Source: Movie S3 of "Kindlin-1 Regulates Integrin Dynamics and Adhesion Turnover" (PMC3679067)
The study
The authors use an immortalised keratinocyte line from a Kindler syndrome patient that lacks the integrin co-activator kindlin-1 (KS cells). They put back full-length or truncated kindlin-1 and examine adhesion, spreading, migration, cell-matrix adhesions and integrin trafficking.

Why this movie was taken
It is one of three live-imaging conditions (no kindlin-1, full-length, truncated). These are KSKdel581 cells: KS cells stably expressing eGFP-kindlin-1 cut after residue 581, which removes the integrin-binding site in the F3 domain. They also express mCherry-vinculin, a focal adhesion marker. Left panel: mCherry-vinculin; right panel: the eGFP-tagged truncated kindlin-1. Colours are the ImageJ 'fire' lookup table, so they show intensity in each channel, not different markers. TIRF microscopy, penetration depth 90 nm, so only signal close to the substratum is seen; collagen-1-coated glass, 37°C. One image every 30 s, total 30 min. No clock or scale bar in the frames.

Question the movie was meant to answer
How do vinculin-containing adhesions and cell shape behave over time in these cells, and where at the basal surface is the truncated kindlin-1 found?

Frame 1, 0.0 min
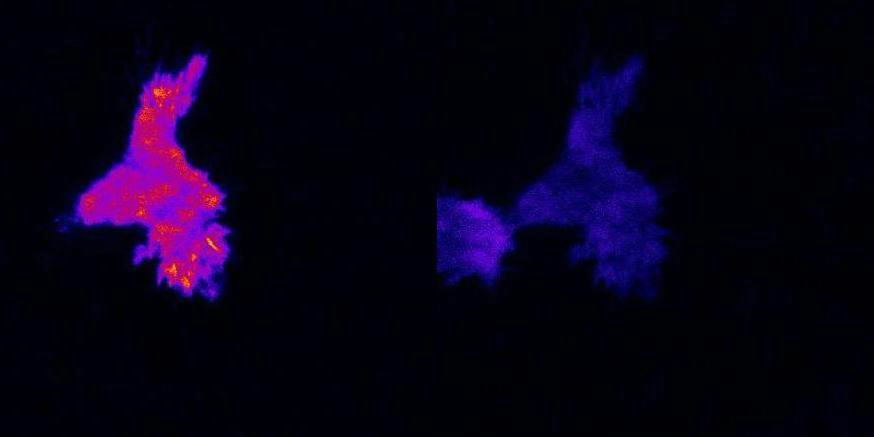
Keratinocytes hold onto collagen through integrins, mainly α2β1 on this substrate. Talin and kindlin bind the β-integrin tail and help switch the receptor on. Vinculin joins the talin–actin link, early and even before load in some epithelial cells, and accumulates faster where an adhesion matures (PMC8009661), so its clusters mark where the cell is building grip. This patient line lacks kindlin-1 and has been given a version missing the integrin-binding site in F3, which tests whether kindlin-1 must bind integrin to reach adhesions and support them. Kindlin-2, reported at normal levels in Kindler patients' cells (PMC6345584), could cover part of its role.

The cell is attached but unevenly spread, with one long narrow arm, a blunt side lobe whose tip touches a neighbour, and a ragged, spiky lobe opposite the arm. Vinculin lies mostly as a diffuse pool near the membrane. Only a few compact clusters stand out, chiefly in the ragged lobe, where one slender streak looks like a mature focal adhesion under load; the broader patches could be adhesions or simply membrane lying closer to the glass. The truncated kindlin-1 is dim across the same footprint, about twice its average at the base of the arm, with no clear enrichment at the vinculin streak, as expected if it cannot dock on integrin, though weak signal could hide a small amount. The neighbour carries more kindlin but almost no detectable vinculin reporter, so expression varies between cells. One frame cannot show adhesion turnover.

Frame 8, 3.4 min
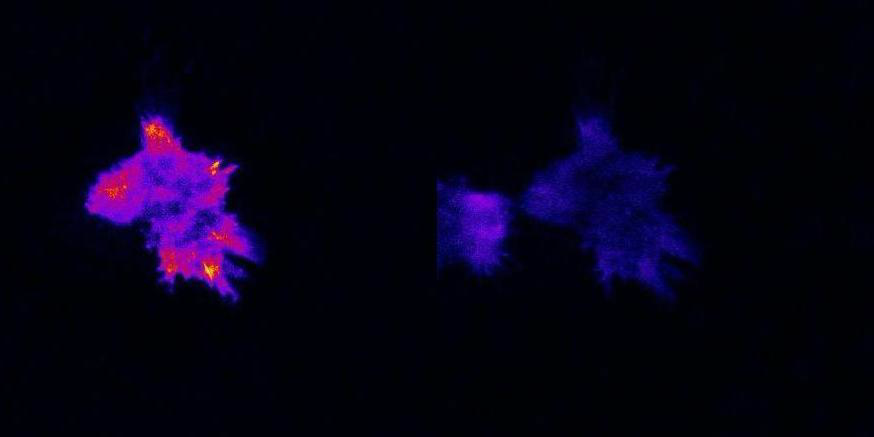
The cell is pulling in its long arm while gripping on the opposite side, so it is beginning to polarise. The arm shortens progressively, about half of its contact area gone by 2.4 min and three quarters by 3.4 min, leaving faint strands like retraction fibres, where membrane stays stuck to collagen. It held no clear streak-like adhesions, so actomyosin contraction probably overcame its weak attachments. Vinculin brightens in the stub, but this could be material crowding in as the arm contracts.

On the far flank and ragged lobe, the cell extends spikes. By 1.9 min vinculin has gathered into new streaks at a spike on the flank and near the lobe's edge; both persist to 3.4 min, while the original streak has faded into a patch. So the cell can build and turn over adhesions within minutes, perhaps using kindlin-2. Both reporters dim centrally by about 40%, suggesting the membrane is lifting off the glass. Truncated kindlin-1 stays broadly spread and forms no streak of its own. It is about a third brighter under the lobe's vinculin streak than around it at 3.4 min, which could be a little recruitment or simply closer membrane.

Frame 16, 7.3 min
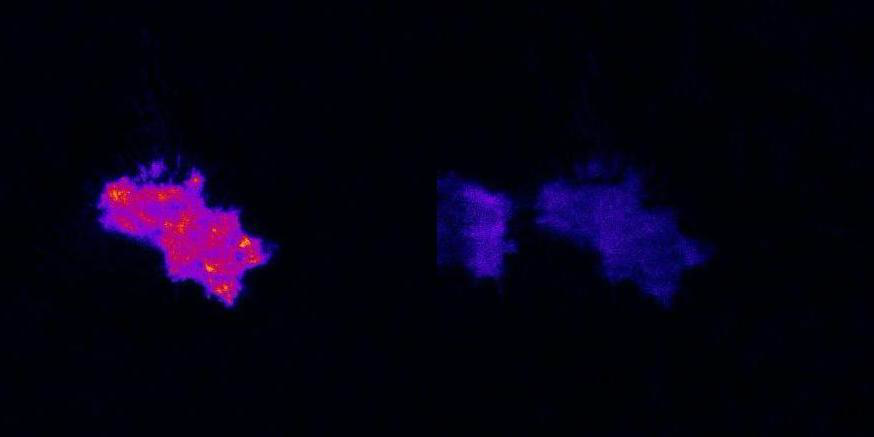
The cell finishes pulling in its arm, lets go of its neighbour and gathers into a compact, elongated body, held mainly at the ragged lobe. The stub collapses into the body between 3.9 and 4.8 min, then the same margin peels back more slowly, leaving small tags of membrane on the collagen by 6.8 min. The contact between the blunt lobe and the neighbour, reduced to a thin strand, parts between 6.3 and 7.3 min as the lobe withdraws. The flank vinculin streak is lost during the fast collapse; it may have disassembled or been pulled free.

The ragged lobe draws in or fills between its spikes. Vinculin gathers near one point by 4.8 min and stays in place as the rear retracts, as expected of an anchored adhesion. The older streak also stays put but shrinks, while another cluster builds at the neighbouring tip. Grip is thus renewed near the edge, yet the front barely advances, so this is mostly rear retraction.

The central dimming reverses by about 5.3 min, probably as membrane settles back onto the glass. Truncated kindlin-1 remains broadly spread, but it is locally brighter beneath the vinculin clusters, by about 40–60%; this may only report membrane held close to the collagen there.

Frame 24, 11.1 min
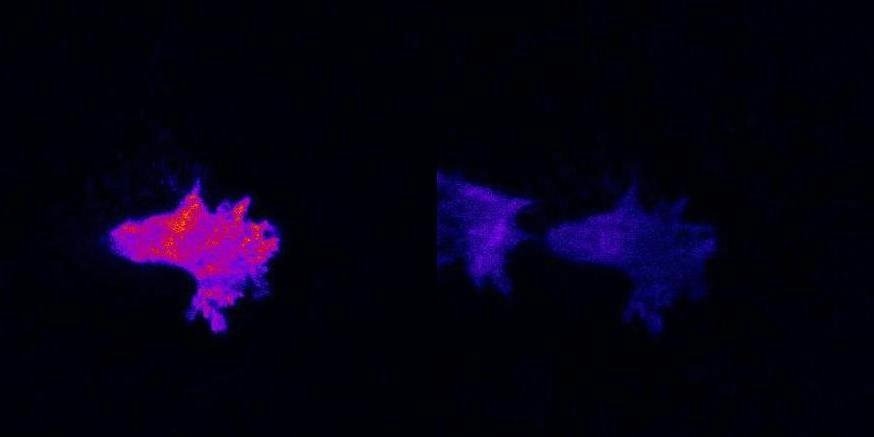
The cell stops simply gathering itself in and remodels its front, pushing out a new branched process while its old grips weaken. The rear's upper margin withdraws by 8.7 min and loses its vinculin patch there. The rear then swings sideways and tapers, and the edge between it and the ragged lobe becomes a smooth inward arc, as expected of a contractile cortex strung between anchored points.

Vinculin clusters in the ragged lobe shrink from about 8.7 min. The new process shoots out from the lobe's tip mostly between 9.7 and 10.6 min. Vinculin at its base fades by 11.1 min, so protrusion, probably actin-driven, is outpacing stable adhesion. On the opposite flank, spikes sharpen and vinculin forms a broad wedge behind the largest, perhaps a loaded grip or closely apposed membrane.

Truncated kindlin-1 enters the process only dimly and becomes nearly twice as strong toward the rear as toward the front, without forming adhesion-like clusters. The neighbour extends a point that reaches the rear tip as a thin strand by 11.1 min, but a functional contact cannot be established here.

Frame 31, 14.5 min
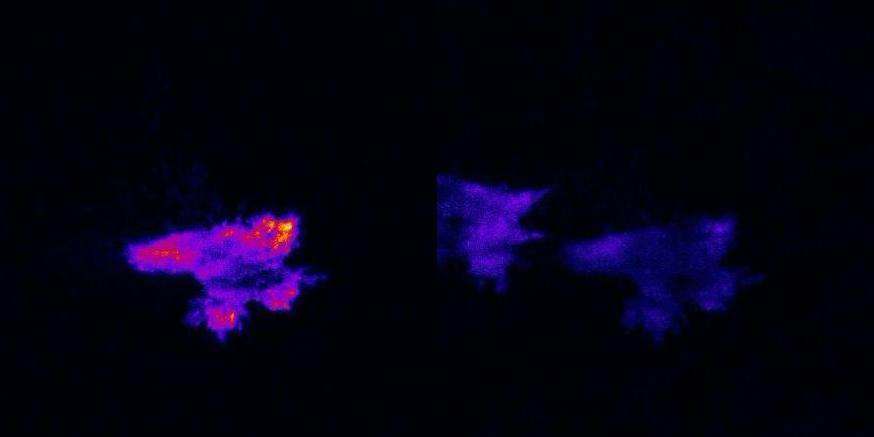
The cell now turns protrusions into grips: it spreads at the front in three lobes and releases its flank. A thin fan, probably actin-driven, emerges beside the earlier process and widens until 12.6 min, nearly free of vinculin clusters at first. By 13.5 min vinculin has gathered in it and at the process tip, so adhesion assembly follows protrusion by about a minute. The uppermost front lobe also advances, and its vinculin becomes the strongest of the movie so far, staying there through 14.5 min.

The largest flank spike collapses by about 12.1 min and its neighbour by 14.0 min. The wedge behind the first outlasts it, then disperses, which weakens its reading as a loaded grip. The rear narrows and creeps forward, so the cell now makes a modest net advance, and the neighbour's thin strand to it is gone by 14.0 min. Between lobes, both reporters dim, probably where membrane lifts or thins.

Truncated kindlin-1 roughly doubles at the tip of the upper lobe between 12.6 and 14.5 min, becoming as bright as at the rear and peaking where vinculin does. This is the closest match between the two so far, but closer membrane could raise both signals, so it is not clear adhesion recruitment.

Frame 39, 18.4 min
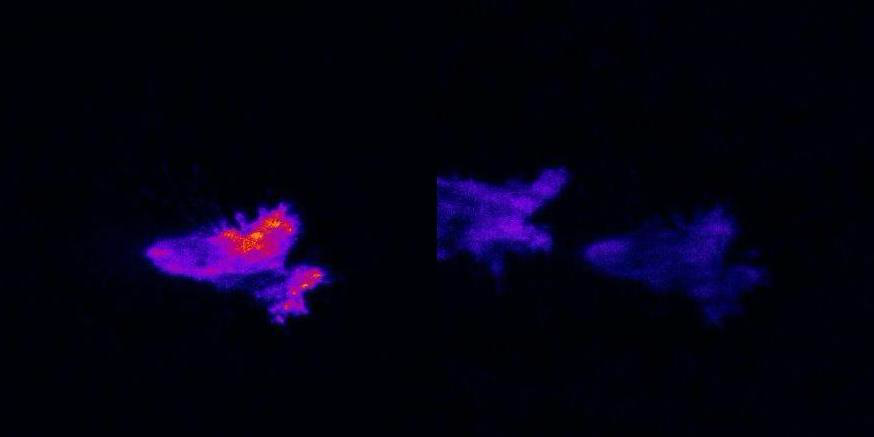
The cell is choosing between its protrusions: it abandons the lowest of the three front lobes and consolidates the other two. That lobe loses about a third of its contact area between 15.0 and 16.0 min while its vinculin clusters dim over the same minute; it is a tag at 16.9 min and has disappeared by 17.9 min. Shrinkage and vinculin loss run together, so which came first, weakening adhesion or contraction, is not resolved. The neighbouring lobe gains compact vinculin clusters from about 16.0–16.5 min and persists, although a dim bridge, probably lifted or thin membrane, links it to the body.

In the upper lobe, vinculin shifts from the tip into a broad band behind the flank by 17.9 min, as fine spikes emerge there. The band could be new small adhesions or closely apposed membrane. Rear vinculin declines steadily, roughly halving by 18.4 min; the tip advances chiefly after 16.9 min.

Truncated kindlin-1 forms no streaks, but its brightest front patch sits at the upper lobe's tip with the vinculin there, and stays while that vinculin moves off. It also remains strong at the rear as vinculin fades. It can therefore share a place with vinculin without following its turnover, which argues against stable docking in the same adhesions. The kindlin-rich neighbour pushes out a blunt process by 18.4 min.

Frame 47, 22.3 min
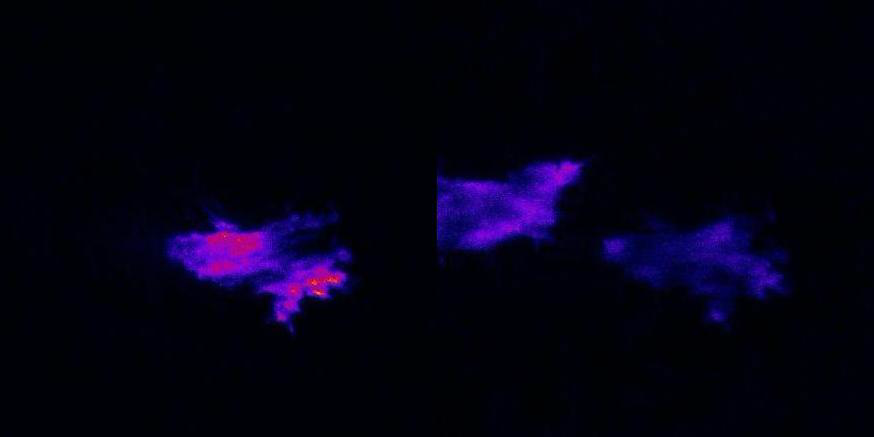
The cell shifts its grip from the upper lobe to the lower front lobe, so the front lobe kept earlier now looks like its main anchor. There vinculin reorganises into compact streaks by 20.8 min, two of them roughly parallel by 21.8 min, while the edge edges forward and the dim bridge to the body partly fills in. The rear advances fastest between 18.4 and 19.8 min, more slowly to 21.3 min, then stalls.

The upper lobe pushes out faint strands from 19.8 min, in which no vinculin clusters form in this interval, and its vinculin falls about fourfold, leaving a broader, weaker patch in the body. Truncated kindlin-1 still lights the upper lobe at 22.3 min, hardly dimmer than before, so vinculin is probably leaving rather than the membrane simply lifting. Kindlin is no stronger than average beneath the body patch, which weakens the close-membrane explanation for it.

At the rear, kindlin narrows to a small bright spot that stays fixed on the collagen as the rear edge draws up to it, perhaps membrane held close to the glass. In the lower lobe kindlin brightens until, by 21.8 min, it is as strong as anywhere in the cell and lies close to the vinculin streaks, without resolving into streaks itself; the overlap is too coarse to show recruitment. The neighbour draws its blunt process into a point.

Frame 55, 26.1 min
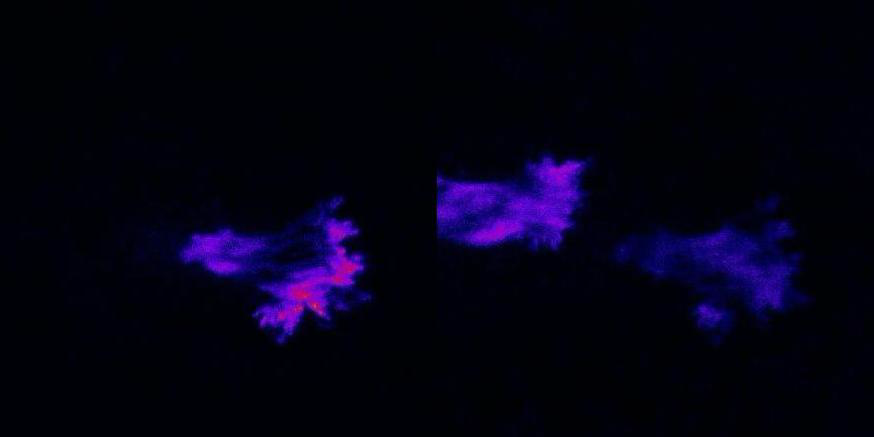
The cell joins its separate front protrusions into one broad leading edge and moves its grip forward. A faint rim spans the gap between the upper strands and lower lobe at 22.7 min, probably a thin actin-driven sheet. Vinculin gathers along this rim by 23.7 min and forms a nearly continuous, scalloped band by 24.7 min, again about a minute or two behind protrusion. In the lower lobe, the tip streaks disperse while vinculin roughly doubles nearer the base, and the lobe fans into spikes by 25.6 min.

Vinculin drains from the body patch, falling by half, and the rear narrows and creeps forward. The small rear kindlin spot fades too, so some lifting may contribute.

Truncated kindlin-1 lights the zone behind the front where vinculin is low. Membrane there is thus probably near the glass, and vinculin is selectively concentrated at the edge. Kindlin forms no matching band. It does build a compact patch at the side of the lower lobe, among the brightest in the cell by 26.1 min; vinculin rises there too, but its strongest cluster lies beside the patch, nearer the lobe's base, where kindlin is dim. The neighbour also broadens its point into a spiky front.

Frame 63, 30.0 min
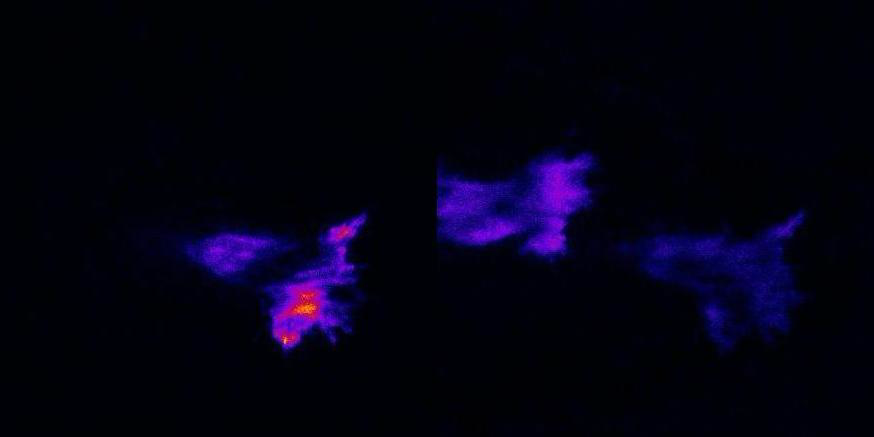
The cell breaks its continuous front grip into a few strong anchors, mostly in the lower lobe. Vinculin intensifies at the lobe's base from 26.6 min and, from about 27.6–28.1 min, at its tip, while the spikes merge into a blunt lobe. Both clusters persist and the base becomes by far the strongest patch in the cell at this stage, though its peak stays below the upper lobe's at 15.0 min; it is probably growing adhesions under actomyosin load, but is too broad to resolve single ones. The middle of the front band dims by about a third at 29.0 min, so that part of the grip was short-lived. At the upper corner, the older strand is lost as a forward spike forms with vinculin behind its tip. The front also fills in beside the lower lobe from about 28.5 min, but the rear barely advances.

Truncated kindlin-1 is dim beneath the strongest vinculin patch, below its own cell average, so close membrane alone cannot explain that patch, and recruitment is not evident. Its patch beside it in the lower lobe peaks near 27.1 min and then fades. By 29.0 min kindlin is brightest of all in the upper spike, together with vinculin, where closer membrane could contribute. Thus these cells still build and remodel vinculin adhesions within minutes, and the truncated protein sometimes shares a site with vinculin but is not needed at the strongest one; whether these dynamics are abnormal needs the other two conditions.

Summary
The keratinocyte grips collagen through integrins, and vinculin clusters mark where those receptors are coupled to actin. This cell moves by repeatedly protruding, gripping and letting go. It pulled in its long arm, about half by 2.4 min and the rest by 4.8 min, parted from its neighbour between 6.3 and 7.3 min, and had gathered into a compact body by 7.3 min. A branched process shot out at 9.7–10.6 min, and by 14.5 min the front had three lobes, with vinculin gathering about a minute or two behind protrusion. One lobe shrank and lost vinculin together from about 15.0 min and was gone by 17.9 min. The grip moved to the lower lobe by 22.3 min, spread along a new front edge by 24.7 min, then concentrated in a few anchors by 30.0 min as the body's vinculin dimmed. Rear and front both advanced by most of a cell length, while the contact area halved. Truncated kindlin-1 stayed spread over the basal surface in broad patches. Kindlin-2, reported at normal levels in Kindler patients' cells (PMC6345584), may support the adhesions that still form, but it was not imaged.

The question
The movie answers both parts partly. Vinculin adhesions form, shift and disappear within minutes, and cell shape changes with them: compare the arm at 0.0 min, the compact body at 7.3 min, the three lobes at 14.5 min and the few front anchors at 30.0 min. Truncated kindlin-1 covers the basal footprint without adhesion-like streaks, yet it is locally brighter at many vinculin spots, by roughly a fifth against 7% at sites equally far from the edge. The full-length cell shows a similar local rise, so these spots do not separate the two proteins; membrane held close to the glass could produce both. The better evidence is at larger scale. The two reporters match well early but lose that match after about 18 min, and at 30.0 min kindlin is dim beneath the strongest vinculin patch, whereas in the full-length cell they stay matched throughout. In the companion movies, the cell without kindlin-1 also travels on changing lobes, while the full-length cell stays broadly spread and moves less. With one cell per condition, this cannot show that the dynamics are abnormal.

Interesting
First, lobe fate and vinculin go together: the lobe that lost it retracted, while its neighbour gained clusters and lasted. Adhesion strength may select which protrusions survive, but shrinkage and vinculin loss began together, so the order is open. My confidence is low to moderate, as this is one cell and one clear contest. Track many lobes with an actin marker, then locally release contractility or disrupt adhesion.

Second, truncated kindlin-1 remains where vinculin leaves: at the tip of the upper lobe vinculin falls about tenfold between 15 and 24 min while kindlin hardly changes. It may bind membrane without integrin; kindlins diffuse freely along the membrane, largely through the PH domain, and integrin-binding mutants of kindlin-2 are less often immobile (PMC8149821). Cytosolic protein within the TIRF field could look the same. I am fairly sure of the mismatch, but not its cause. Compare a membrane marker and free eGFP, mutate the lipid-binding sites and measure recovery after bleaching.

Third, the kindlin-rich neighbour, in contact until about 7 min and again by a thin strand at 11–13 min, spreads in the direction the cell is travelling, from 14.5 to 30.0 min. This could be following along shed membrane or matrix, or coincidence. Confidence is low. Track isolated and paired cells and label the retraction fibres.

